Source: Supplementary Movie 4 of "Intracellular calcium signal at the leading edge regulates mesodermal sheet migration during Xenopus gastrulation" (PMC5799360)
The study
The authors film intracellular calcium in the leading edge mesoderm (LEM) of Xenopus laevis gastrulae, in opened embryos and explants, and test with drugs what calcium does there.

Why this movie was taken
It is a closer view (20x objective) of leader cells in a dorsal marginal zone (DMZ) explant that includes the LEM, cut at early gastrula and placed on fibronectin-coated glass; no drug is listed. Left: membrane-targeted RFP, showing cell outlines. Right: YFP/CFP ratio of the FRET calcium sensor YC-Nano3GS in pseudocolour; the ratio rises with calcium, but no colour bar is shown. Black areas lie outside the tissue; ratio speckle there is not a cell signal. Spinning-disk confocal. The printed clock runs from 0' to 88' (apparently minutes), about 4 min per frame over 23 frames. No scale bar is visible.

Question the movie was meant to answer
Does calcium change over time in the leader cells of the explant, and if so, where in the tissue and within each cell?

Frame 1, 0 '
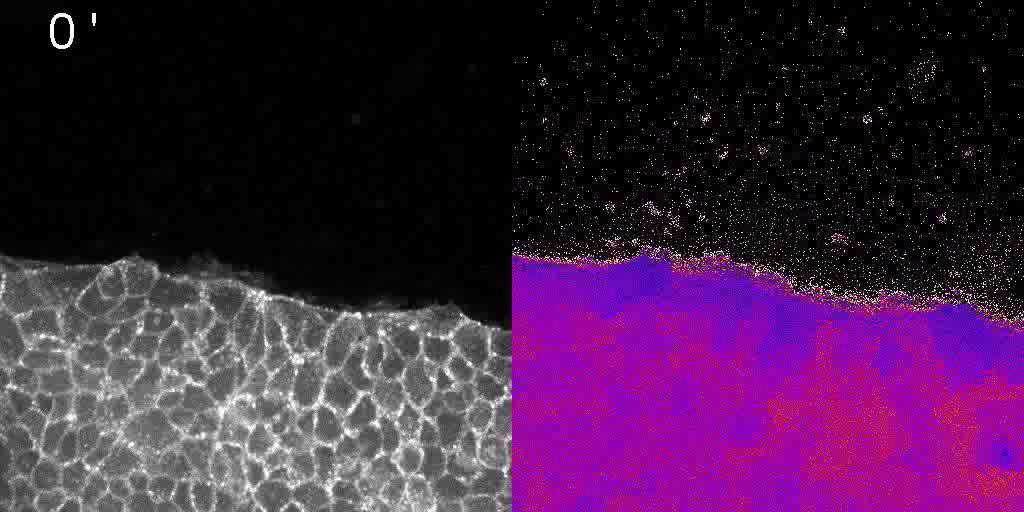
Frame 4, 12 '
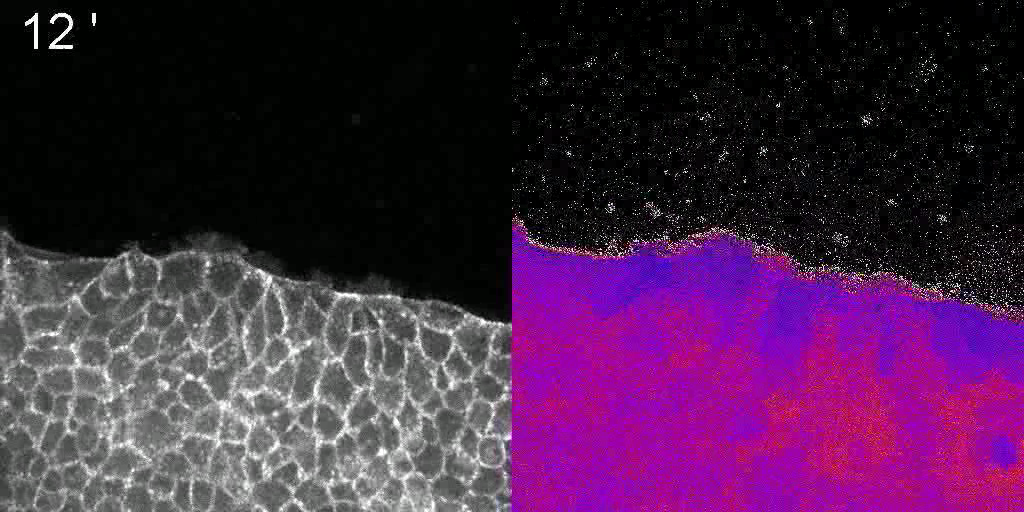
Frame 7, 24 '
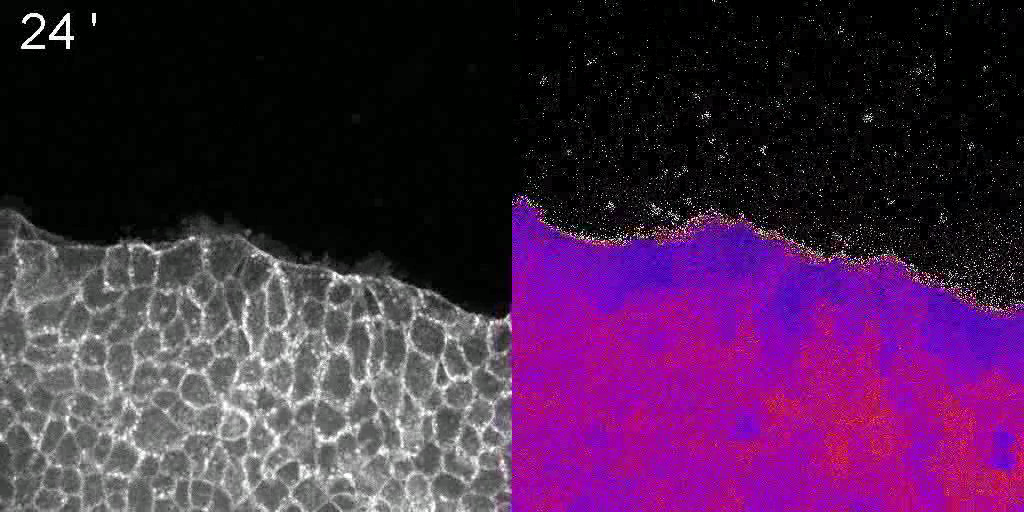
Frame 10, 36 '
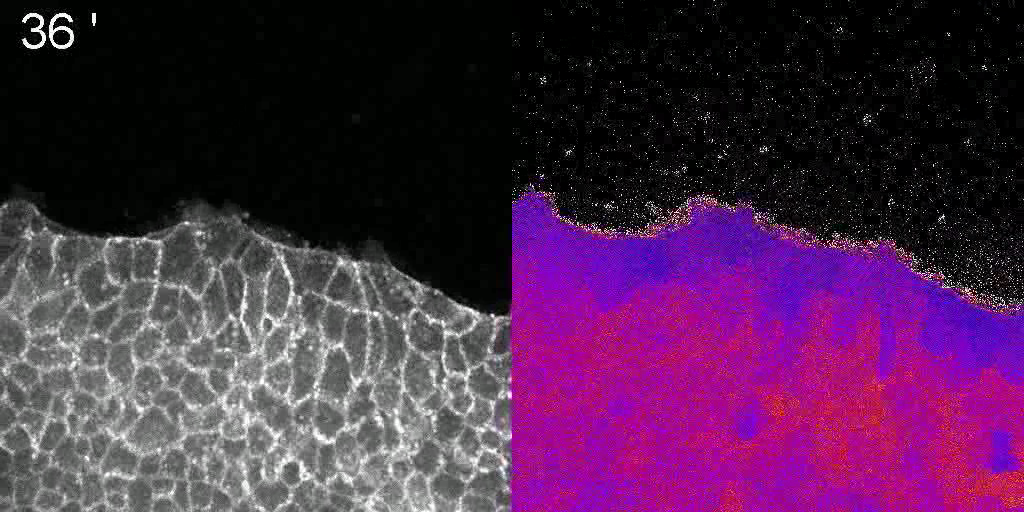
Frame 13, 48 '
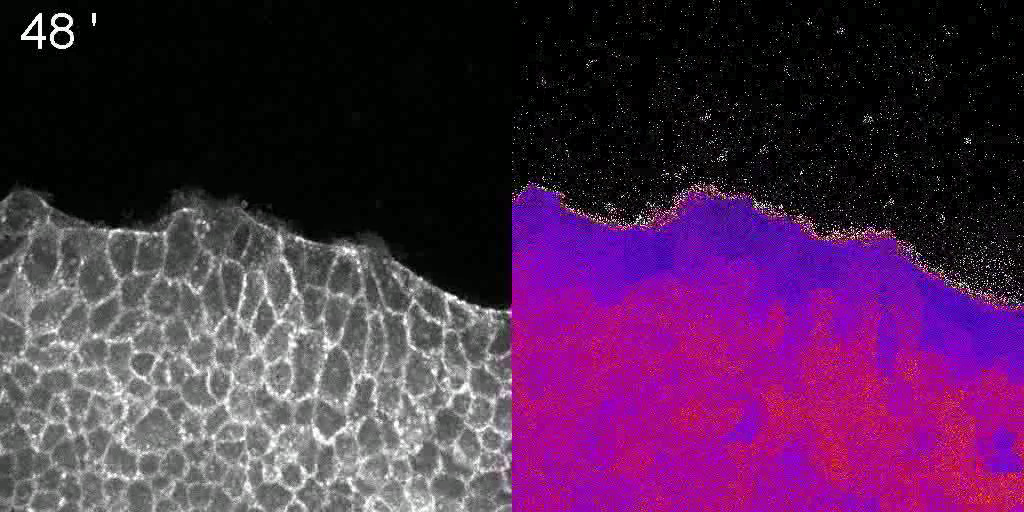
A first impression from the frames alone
Leaders crawl for 88 minutes with no visible calcium spike, and the footage probably is not the untreated explant the caption names. Seen: the margin advances with lamellipodial fringes, yet no leader body rises clearly above its neighbours in any of the 23 frames, including groups that start late. From the notes: the same frames are supplied as Supplementary Movie 5 (BAPTA-AM, 10x), cell size fits 10x, and the untreated explant at the same interval shows raised leaders in every frame. Inference: the cells are calcium-buffered, and crawling does not need large leader transients. The label decides whether this is a contradiction of the paper's leader transients or a drug result.

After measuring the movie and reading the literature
Movie 4 duplicates the calcium-blocked explant movie
All 23 frames of the film captioned as untreated frog mesoderm with calcium waves are identical to the film captioned as drug-treated (BAPTA-AM), so the missing calcium flashes at its crawling edge are most likely the drug effect the paper already reports.

What cannot be settled here comes first: no acquisition metadata, no matched vehicle movie and no second BAPTA movie were available, so treatment and cause are inferred from one explant.

At gastrulation the leading mesoderm crawls over fibronectin, and the paper says its front cells flash with calcium. Movie 4 should show these flashes close up in an untreated explant. The first reader saw crawling without flashes and doubted the label. Both points hold, within limits.

Label: 23 of 23 decoded frames equal those of Movie 5, captioned BAPTA-AM, 10x. At least one caption is wrong. Leader cells are about 31 px across, against 27 and 31 px in two other 10x explant movies; a 20x view should roughly double that.

Calcium: following the margin, 0 of 437 front tile-frames rose above follower level, against 174 of 437 in untreated Movie 3 and 58 of 437 in cytochalasin-D Movie 6. A moving-median test agreed: 0, 87 and 32 such events. The tissue is not fully silent. Ten leader specks passed 1.3x and 33 passed 1.2x without reaching follower level, one follower patch brightened at 44', and synthetic rises of x1.25 were mostly missed (11/40). The claim is no large leader transient, not none.

Crawling: every margin column advanced, by 70.6 px on average, against 133.4 px in Movie 3 and 28.9 px in Movie 6. One explant against one cannot prove slowing, but 0.53 is close to the BAPTA/DMSO leader velocity ratio of Fig. 4e.

The best account is that the BAPTA film was supplied twice and shows chelated cells, about 93%. Against it, ordinary DMZ explants can be quiet at single time points (Fig. 3b at 0'; Fig. 5a before ionomycin). Slow sampling is a weak rival, because Movie 3 shows flashes at the same interval. Who introduced the duplicate is unknown.

Under that label there is no contradiction. The paper plots nearly abolished transients and slower but continuing migration in eight BAPTA explants (Fig. 4) and reduced but present protrusions (Fig. 6). That crawling does not need large leader transients is implicit there; the authors' "required for the normal cell migration" is compatible.

Nothing new in biology remains. The practical value is a correction: Movie 4 as supplied cannot support the statement that transients are wave-like in DMZ explants, whose visible examples come from cap-less embryos (Fig. 1b; Movie 1). The statement itself may be true. One search showed no correction. Original metadata or the missing 20x movie would settle it.

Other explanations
1) Untreated 20x explant, Movie 5 holding the wrong file. For: Movie 4's caption. Against: no waves in 23 frames, 10x-like cell size in 1 of 1 explant, halved advance. Not excluded by metadata. About 0.03.
2) Naturally quiet untreated 10x explant, or a third condition, both captions wrong. For: quiet single time points exist (Figs 3b, 5a). Against: the lowest of 7 DMSO explants in Fig. 4b still has about 12 row-1 transients per 3 h (by eye). About 0.04.
3) Untreated (rival 1 or 2), with transients missed by 4-min sampling. For: most last 180-210 s. Against: Movie 3 shows them at the same interval. My estimate from Fig. 4b is about 12 sampled events in 88 min at the DMSO median, 4-5 at the lowest; at a 20x half-width field and lowest rate zero has about 9% chance, so this argument alone is weak. This is a mechanism for rivals 1-2, not extra probability.
4) Display scaling hides spikes. Against: index mid-range, a follower rise visible, x1.4 synthetic rises found 40/40. Large spikes unlikely to be hidden; small ones could be (11/40 at x1.25). In Suppl. Fig. 1b a typical transient is only about 1.2x in real ratio, and the index-to-ratio conversion for this movie is unknown.
5) Archive or tool duplicated one file. Not excluded; changes who erred, not what the footage shows.

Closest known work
PMC5799360 (source, opened): same drug result, n = 8 BAPTA explants; what is left as new is only that the Movie 4 and Movie 5 files are the same footage. PMC2814847 (opened, one passage): in Xenopus chordamesoderm, weakly protrusive cells rarely raise calcium; different tissue, no test here of chelated leaders. PMC9341042 (not opened, search result only): a correction for a duplicated supplementary video; same kind of error, unrelated biology.

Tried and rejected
The moving-median test alone was not enough, since it drops newly covered ground; the margin-following test was added. Specks at 1.15-1.3x in Movie 4 leaders were not counted as leader transients because none reached follower level; that condition is strict here because leaders sit at about half of follower index, so small rises remain possible. The falling leader ratio was not pursued (uncalibrated; thickness, background and bleaching untested). Absolute speed was not used as a test: no scale bar in the movie. Movies 1 and 2 were not used as size rulers (cap-less preparation, possibly cropped). Disclosure: my a check loop also read a sandbox folder 'other7' that I had not opened through the tool; nothing here rests on it.

